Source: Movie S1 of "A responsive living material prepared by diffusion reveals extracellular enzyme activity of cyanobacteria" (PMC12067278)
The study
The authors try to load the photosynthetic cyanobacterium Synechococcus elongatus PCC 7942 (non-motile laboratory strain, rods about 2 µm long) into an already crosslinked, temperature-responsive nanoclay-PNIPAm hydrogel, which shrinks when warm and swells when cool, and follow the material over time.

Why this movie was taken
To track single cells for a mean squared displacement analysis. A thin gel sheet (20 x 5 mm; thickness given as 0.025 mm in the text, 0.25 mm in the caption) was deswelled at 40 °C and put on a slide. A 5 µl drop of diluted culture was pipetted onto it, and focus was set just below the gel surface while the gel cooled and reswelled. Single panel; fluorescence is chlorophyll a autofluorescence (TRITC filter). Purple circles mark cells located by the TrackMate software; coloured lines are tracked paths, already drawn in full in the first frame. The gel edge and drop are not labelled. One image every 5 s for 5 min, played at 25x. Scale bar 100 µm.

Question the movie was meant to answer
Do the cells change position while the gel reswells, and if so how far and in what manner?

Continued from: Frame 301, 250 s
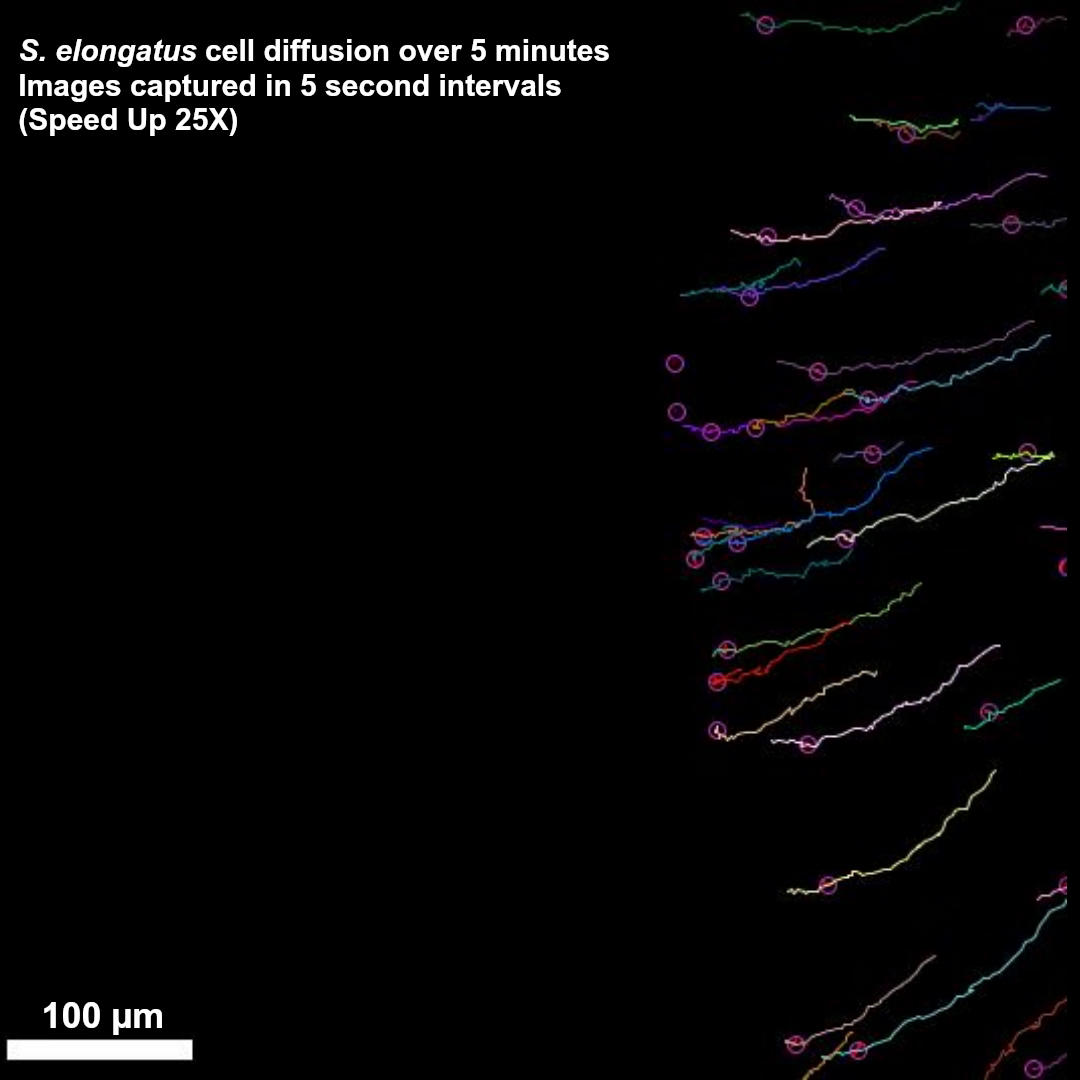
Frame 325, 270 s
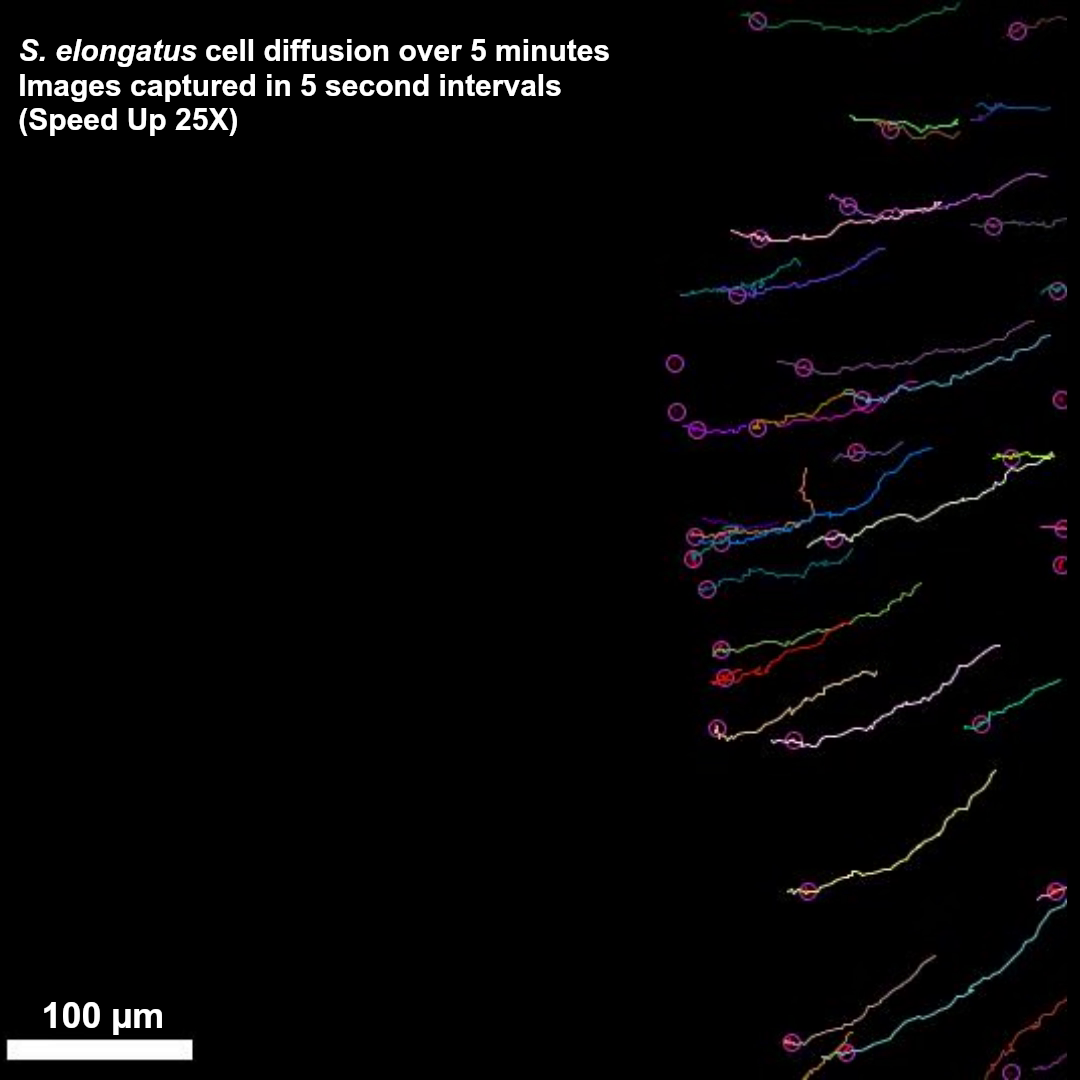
Holding at the border proves reversible: two cells that had been held now leave. One stayed within about 2 µm for some 55 s and now resumes its drift toward the empty region, moving about 6 µm. The other stayed within about 2 µm for 70 s, where free diffusion would give about 9 µm, and now moves back about 5 µm, step by step, while close neighbours advance 3 µm or stay fixed. Both began to shift near 245 s. Release from weak adhesion or from a pocket probably explains this better than cells that were always free. The backward heading hints at a weak return current, but 5 µm alone could still be diffusion.

Other cells stay held. The arrest candidate shifts only about 1 µm, while the cell that passed it gains another 8 µm or so and is now about 33 µm ahead. Two other border cells and the pathless pair also shift about 1 µm or less. Most free cells still ride a current toward the empty region, commonly 4-12 µm in 20 s (0.2-0.6 µm/s), so the driving force has lasted at least four and a half minutes.

Two deeper detections appear and vanish within seconds, consistent with passage through focus. Polymer entry remains unshown.

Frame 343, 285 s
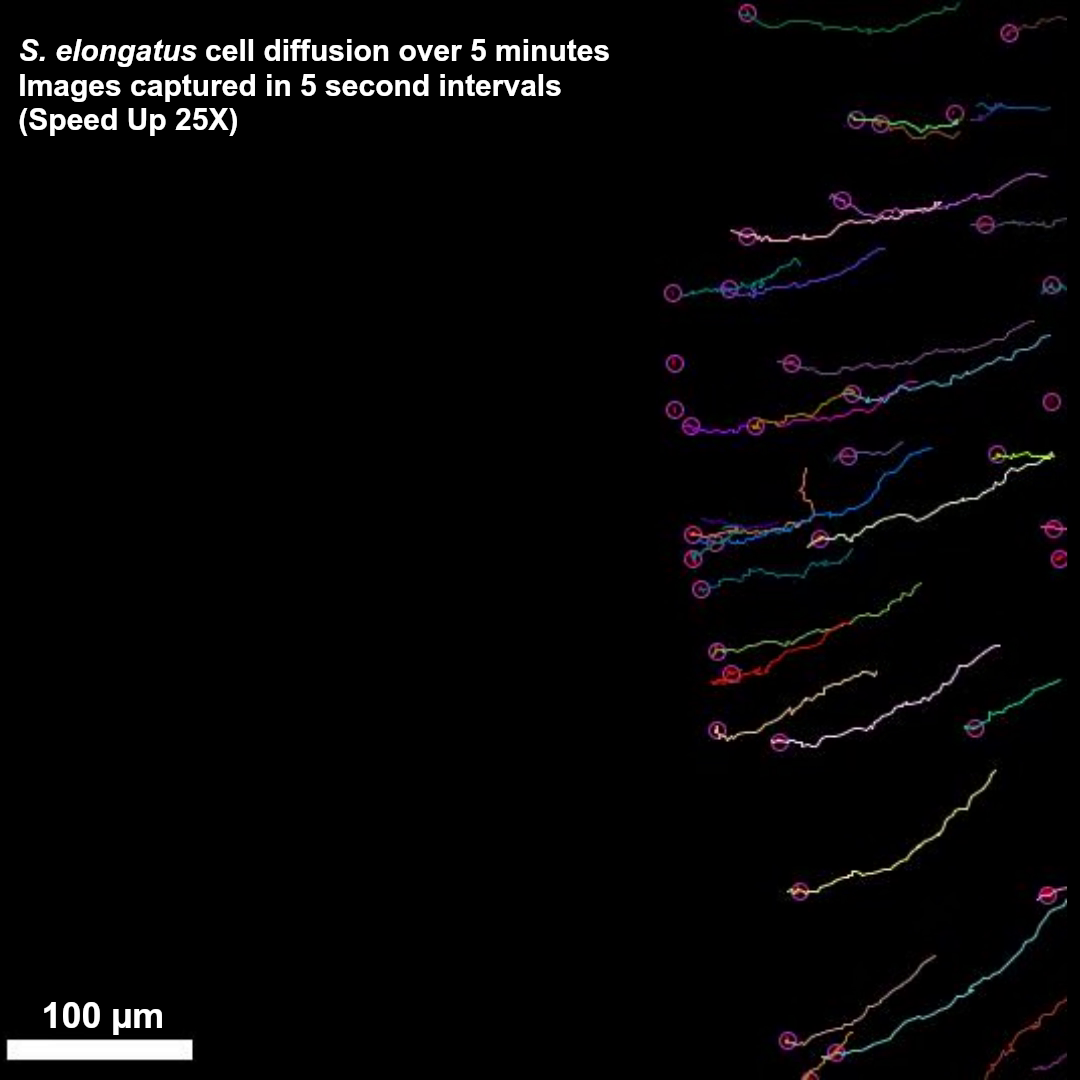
The flow still carries most cells toward the empty region, about 4-8 µm in 15 s (0.25-0.5 µm/s), so it has not died away near the end of the recording. The held cells remain: the arrest candidate, two other border cells and the pathless pair shift about 1 µm or less. The cell that passed the arrest candidate gains only 2-3 µm and is now about 35 µm ahead, fitting slower transport at the margin.

The two released cells keep going their separate ways. One drifts another 5 µm outward. The other retreats another 4 µm or so, about 8 µm in 35 s. That slightly exceeds the 7 µm or so expected from free diffusion, so a weak return current gains some support. Cells that were once held can evidently rejoin the liquid, so stopping at the border is not the same as being built into the polymer.

At the outermost edge, a cell becomes detectable about 4 µm beyond the end of a drift path and then stays put. It may be the one lost there earlier, which would make temporary loss of focus likelier than departure in a return current. Polymer entry remains unshown.

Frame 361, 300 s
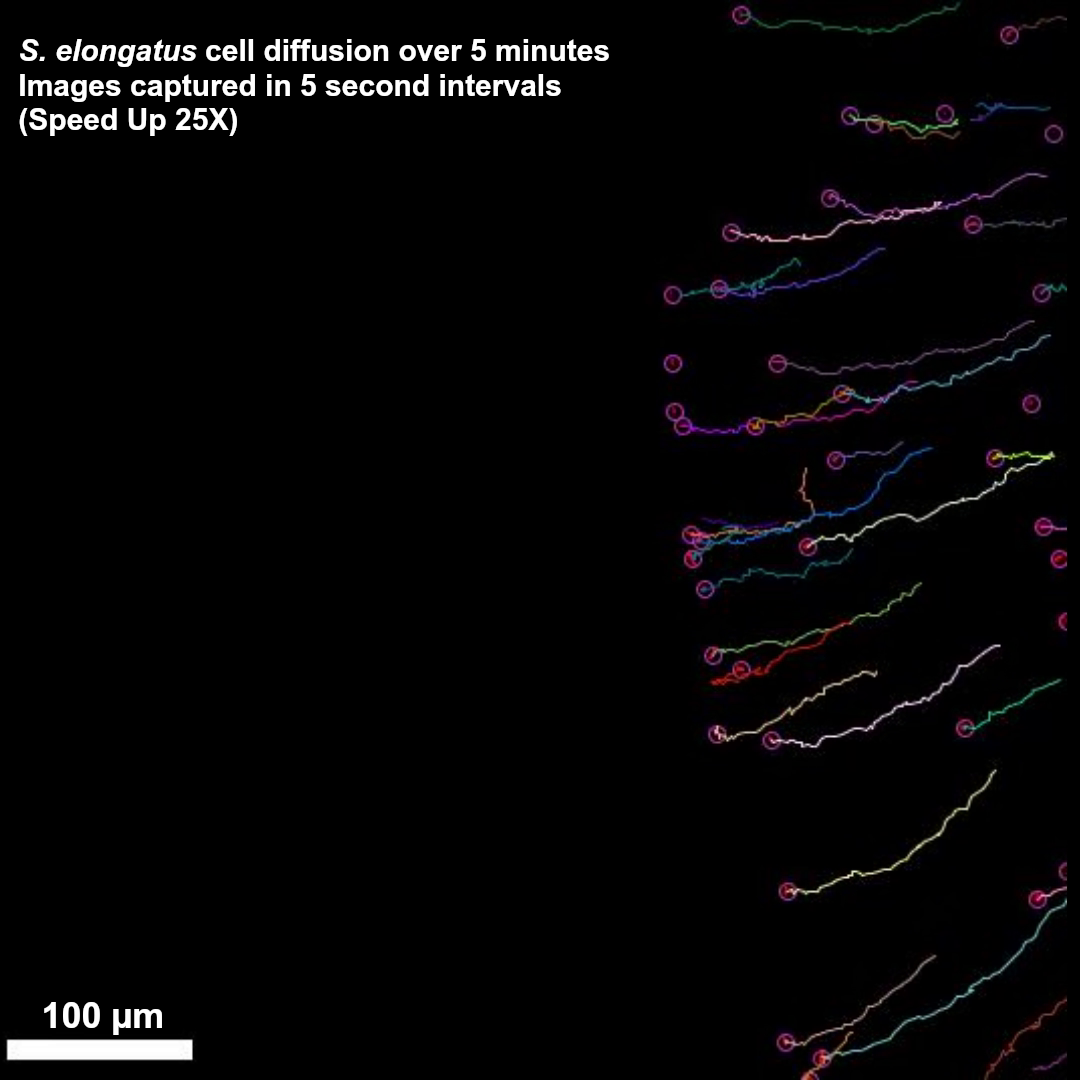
The system ends the recording with directed transport still running: most cells advance another 4-9 µm in 15 s (0.25-0.6 µm/s), and new ones keep appearing at the populated edge. The arrest candidate does not move, while the cell that passed it gains about 4 µm and is now about 40 µm ahead. Two more cells that drifted in have all but stopped near the outermost line, so arrests continue to build up there. Holding is not confined to the border: one object deep in the populated zone also stays fixed while its neighbour drifts about 5 µm.

Of the two released cells, one drifts 6 µm farther outward and the other retreats about 6 µm more, roughly 15 µm in 50 s against about 8 µm expected from diffusion, so a return current is now the better explanation for it.

Over five minutes the cells do change position, some by about 150 µm. Drift with superimposed Brownian jitter describes this better than diffusion alone. Liquid flow is the likeliest carrier, but water uptake by the swelling gel remains unseparated from drop flow. The empty region never fills, and entry into the polymer is not shown.

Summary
*S. elongatus* PCC 7942 does not swim, so these chlorophyll-bearing rods report the motion of their surroundings. Warm, collapsed PNIPAm rehydrates on cooling and should draw water from the culture drop. Evaporation or spreading of the drop can also drive flow.

From 0 to 300 s, most cells are carried toward a cell-free region at roughly 0.2–0.9 µm/s, some by about 150 µm, with Brownian jitter superimposed. Away from the border this motion slows only slightly, from about 0.40 to 0.33 µm/s. New cells keep appearing, yet the cell-free region never fills. One cell retreats about 40 µm near the border between 35 and 105 s, which suggests a return current. From about 110–135 s, cells that drifted in begin to stop near the border while neighbours pass them. Some stay to the end, but two leave again near 245 s. Liquid flow past attached or lodged cells fits this better than a swelling gel carrying everything.

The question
The movie answers this partly. Cells clearly change position: comparing 0, 65, 140, 230 and 300 s, many travel 80–150 µm on headings shared with neighbours, against about 20 µm expected from free diffusion. Mean squared displacement, pooled over all detected cells, grows almost with the square of time, from about 6 µm² at 5 s to about 11,000 µm² at 280 s (exponent near 1.9; pure diffusion gives 1). The jitter around the drift corresponds to roughly 0.1–0.3 µm²/s, about what free diffusion would give. The manner is therefore mainly drift plus Brownian jitter, although the on-screen title calls it diffusion. A diffusion coefficient fitted without removing the drift would be too high. A minority stop, and a few move backward.

The movie does not show what drives the drift. Swelling is not visible, the gel and drop edges are unlabelled, depth is unresolved and no cell-free gel or non-swelling control is included. Entry into the polymer is not shown.

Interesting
1. Cells collect at the border. Detected cells in the outermost 45 µm or so rise from about two at 0 s to about fifteen at 300 s. One drifts about 90 µm, then stays within about 2–3 µm from 190 to 300 s. This could be capture by gel or coffee-ring deposition, in which evaporation carries particles to a drop's edge [PMC5316993]. Accumulation is fairly certain, its cause is not. Test: label gel and liquid, image in depth, then rinse.

2. Holding is reversible. Two cells stay within about 2 µm for 55–70 s, then leave near 245 s: one resumes its outward drift, the other, which had drifted about 80 µm in, goes back roughly 15 µm by 300 s. Weak adhesion or a loose pocket is likelier than embedding, so a cell at rest cannot be counted as loaded. Opposite headings suggest recirculation; drying drops of other solutions can flow inward at one depth and outward at another [PMC6289994]. Test: beads imaged at several depths, with evaporation blocked, and longer recordings of held cells.

3. The flow turns. Away from the border, the along-border component falls from about 0.25 µm/s in the first minute to near zero after 230 s, while motion toward the empty region persists. Fixed objects do not move late on, so stage drift does not explain the late heading; before about 75 s there is no fixed reference. A one-image jolt of about 3.5 µm at 120 s affects everything and should be removed before analysis. Fading swelling flow or a changing drop shape could explain the turn (moderate confidence). Test: compare cooling gels with gels held at 40 °C, and pre-swollen gels.

